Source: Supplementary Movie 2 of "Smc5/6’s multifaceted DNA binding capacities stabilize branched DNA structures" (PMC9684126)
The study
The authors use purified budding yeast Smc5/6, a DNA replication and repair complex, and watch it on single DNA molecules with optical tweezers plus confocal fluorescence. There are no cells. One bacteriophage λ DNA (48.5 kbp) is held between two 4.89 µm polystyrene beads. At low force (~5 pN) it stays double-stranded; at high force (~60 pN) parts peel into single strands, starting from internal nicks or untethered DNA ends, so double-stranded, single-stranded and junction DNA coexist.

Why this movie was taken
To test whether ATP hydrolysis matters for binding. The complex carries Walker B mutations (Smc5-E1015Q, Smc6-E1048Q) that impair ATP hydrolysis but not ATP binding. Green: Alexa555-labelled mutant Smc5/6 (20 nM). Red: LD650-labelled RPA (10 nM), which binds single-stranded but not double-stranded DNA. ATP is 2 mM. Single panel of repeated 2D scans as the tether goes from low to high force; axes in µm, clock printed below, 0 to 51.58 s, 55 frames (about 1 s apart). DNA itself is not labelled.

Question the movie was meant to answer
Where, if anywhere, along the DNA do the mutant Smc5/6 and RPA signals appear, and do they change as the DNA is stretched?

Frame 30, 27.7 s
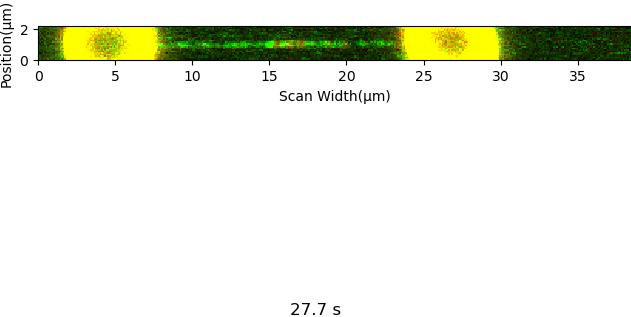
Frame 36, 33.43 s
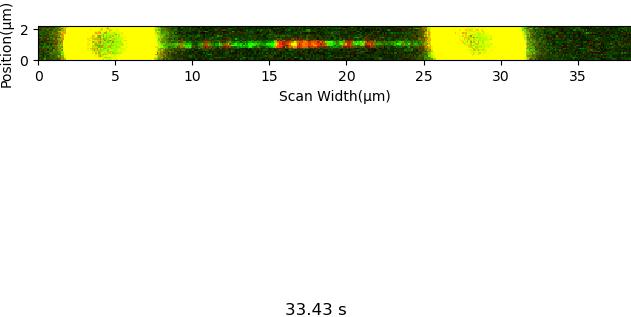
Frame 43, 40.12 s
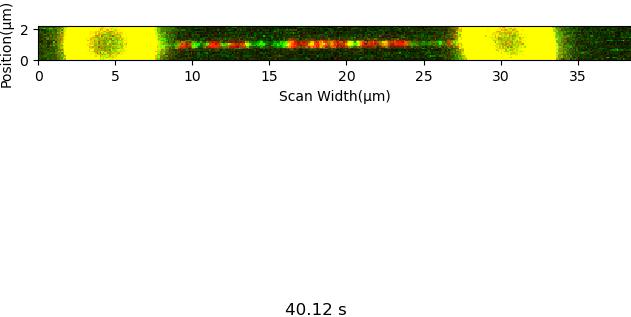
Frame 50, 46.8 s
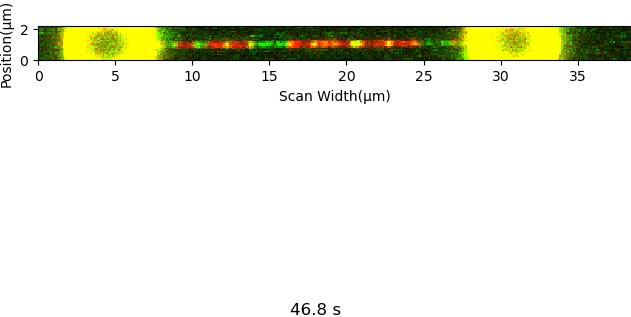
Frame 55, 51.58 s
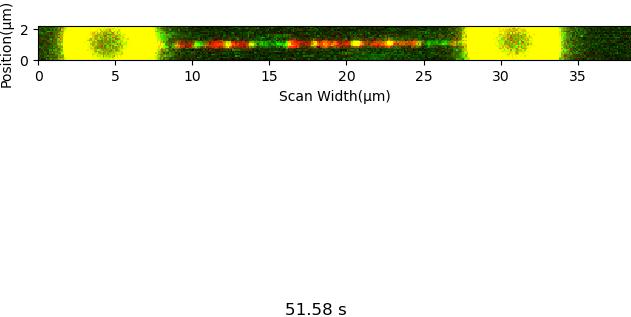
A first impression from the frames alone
Smc5/6 has two fates as duplex opens: compact spots persist while neighbouring RPA tracts are nearly Smc5/6-free, as if opening forks sweep, spare or evict complexes. Seen: before opening, mutant Smc5/6 covers most of this DNA as a patchy line. As RPA tracts lengthen, Smc5/6-marked islands narrow to a few compact mixed spots, and the RPA between them carries little Smc5/6. The spots hold position through the hold. Inference: complexes on converted DNA either fall off or are pushed ahead of two converging forks into the last duplex. The notes record retention of the spots but not where the lost Smc5/6 signal went. A sweep would mean the hydrolysis-deficient complex can be driven along DNA by strand separation although it does not visibly slide by itself. A further possibility is that Smc5/6 holds the last paired segment together and stops a nicked strand fragment from being released.

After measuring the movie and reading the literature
Opening DNA sheds Smc5/6, leaving compact spots
On one stretched DNA molecule, Smc5/6 signal fell by 22-48% in four of the five segments that opened and became coated with RPA, stayed level in the fifth and in both segments that stayed closed, and what remained sat in a few narrow spots.

What cannot be settled comes first. To say why Smc5/6 disappears one needs a repeat with free protein washed out, raw photon counts, an RPA-only movie and more tethers. None is available. This is one DNA molecule.

Smc5/6 is a DNA repair complex that binds double-stranded DNA and, more firmly, the junctions where it becomes single-stranded. Here a mutant that cannot hydrolyse ATP covers a DNA that is pulled until parts open and RPA coats the exposed strands.

The first reader's observation is real. All six RPA tract cores measured carry essentially no Smc5/6, while all five spots inspected persist through the hold. Red does not leak into green.

I then divided the DNA at persistent streaks. Smc5/6 fell by 22-48% in four of five segments that opened; the fifth did not change. Both segments that stayed closed were level, so bleaching cannot explain the difference. Two results speak against a simple link to opening. Signal on the whole tether was already drifting down, and did not fall faster when opening began. One segment rose by half before losing signal. The left tracts lost only 11%. So net loss on opened DNA is seen; active eviction by the fork is not.

Was some protein swept together? At one spot of five (x=356) the centre brightened significantly during opening while its shoulders dimmed, and stopped when pulling stopped. A second showed a weak trend, two showed no change during opening, and one lost signal. An edge of unopened duplex also brightened. In the wild-type movie without RPA, spots brighten about twofold, so loading from solution is a sufficient alternative. Sweeping is possible at one spot, not shown.

Two islands start poor in RPA and end rich in it while keeping Smc5/6; a third stays poor. A collapsed peeled strand carrying both proteins would look like this, and RPA alone also gives bright tract edges. Whether Smc5/6 keeps the strand from being released is untested.

The paper already shows low Smc5/6 on RPA-coated strands and strong junction signal for this mutant, and a wild-type kymograph with a mixed line inside an RPA tract. It does not follow the duplex pool. The nearest outside paper, PMC9756111, reports Smc5/6 being pushed along DNA by a fork junction. What is left as new is small: a segment-by-segment balance on one tether, and two islands that turn RPA-rich without losing their Smc5/6 spot.

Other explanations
(a) Sweeping by converging forks: about 20% likely as a contributor. For: x=356 gains while its shoulders fall, only during opening (1 of 5 spots significant). Against: no gain at x=196 and x=228 during opening, fall at x=314; island x=356 total drops 20.7k to 13.5k; a duplex edge that was not closing also rises.

(b) Sparing, with no gain: fits x=196, and x=228 during opening; x=314 loses signal; does not fit x=356.

(c) Recruitment from 20 nM free protein: likely contributes to gains, about 60%. Supported by movie 1 and paper Fig. 1d, and by segment x=356-389 rising by half. Its weak point is the plateau at x=356 and x=389 in the hold.

(d) Smc5/6 holds the last paired segment and stops strand release: cannot tell. x=356 stays for 7 frames after RPA fills in. Unresolved duplex or a melted bubble needs no such role.

(e) Bleaching or ongoing exchange: cannot be the whole cause, since 2 of 2 unopened segments are level over the same frames, but the earlier whole-tether decline shows some loss independent of RPA.

(f) Green-red bleed-through: excluded. FRET raising red at spots: not excluded.

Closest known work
PMC9756111 (Cell Reports 2022; opened, passages read) is the nearest outside paper. Same: optical tweezers, RPA tracts from nicks, Smc5/6 at fork junctions, and the statement that Smc5/6 captured by a fork junction 'is pushed along the DNA'. Differs: complexes initially on ssDNA, no hydrolysis-deficient duplex pool between opening fronts, no segment-by-segment balance in the passages read.

PMC9684126 (source, opened). Same: empty RPA tracts and junction spots for this mutant. Differs: fate of the duplex pool not followed.

PMC10132971 (loop extrusion) and PMC4081069 (peeling and melting): search abstracts only.

Left as new: on one tether, net loss in 4 of 5 opened segments against 0 of 2 closed, and 2 islands turning RPA-rich with Smc5/6 retained.

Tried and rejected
Bleed-through: rejected. Bleaching as whole cause: rejected by 2 of 2 closed segments. Boundary choice: 33-38% loss in the main tract for ±4 px. Conserved signal (pure sweeping): rejected in 4 of 5 opened segments. Pure sparing at all spots: rejected by x=356. Loss timed to opening: not supported; the whole-tether decline does not speed up. My first report left out the left-tract loss of only 11% and the pre-opening decline, and said no RPA-only data existed; RPA-only kymographs are printed (Fig. 6a, Supplementary Fig. 10a), though no RPA-only movie is. Two scripts failed on array shape and were rerun (rerun in 30); one crop missed the DNA.

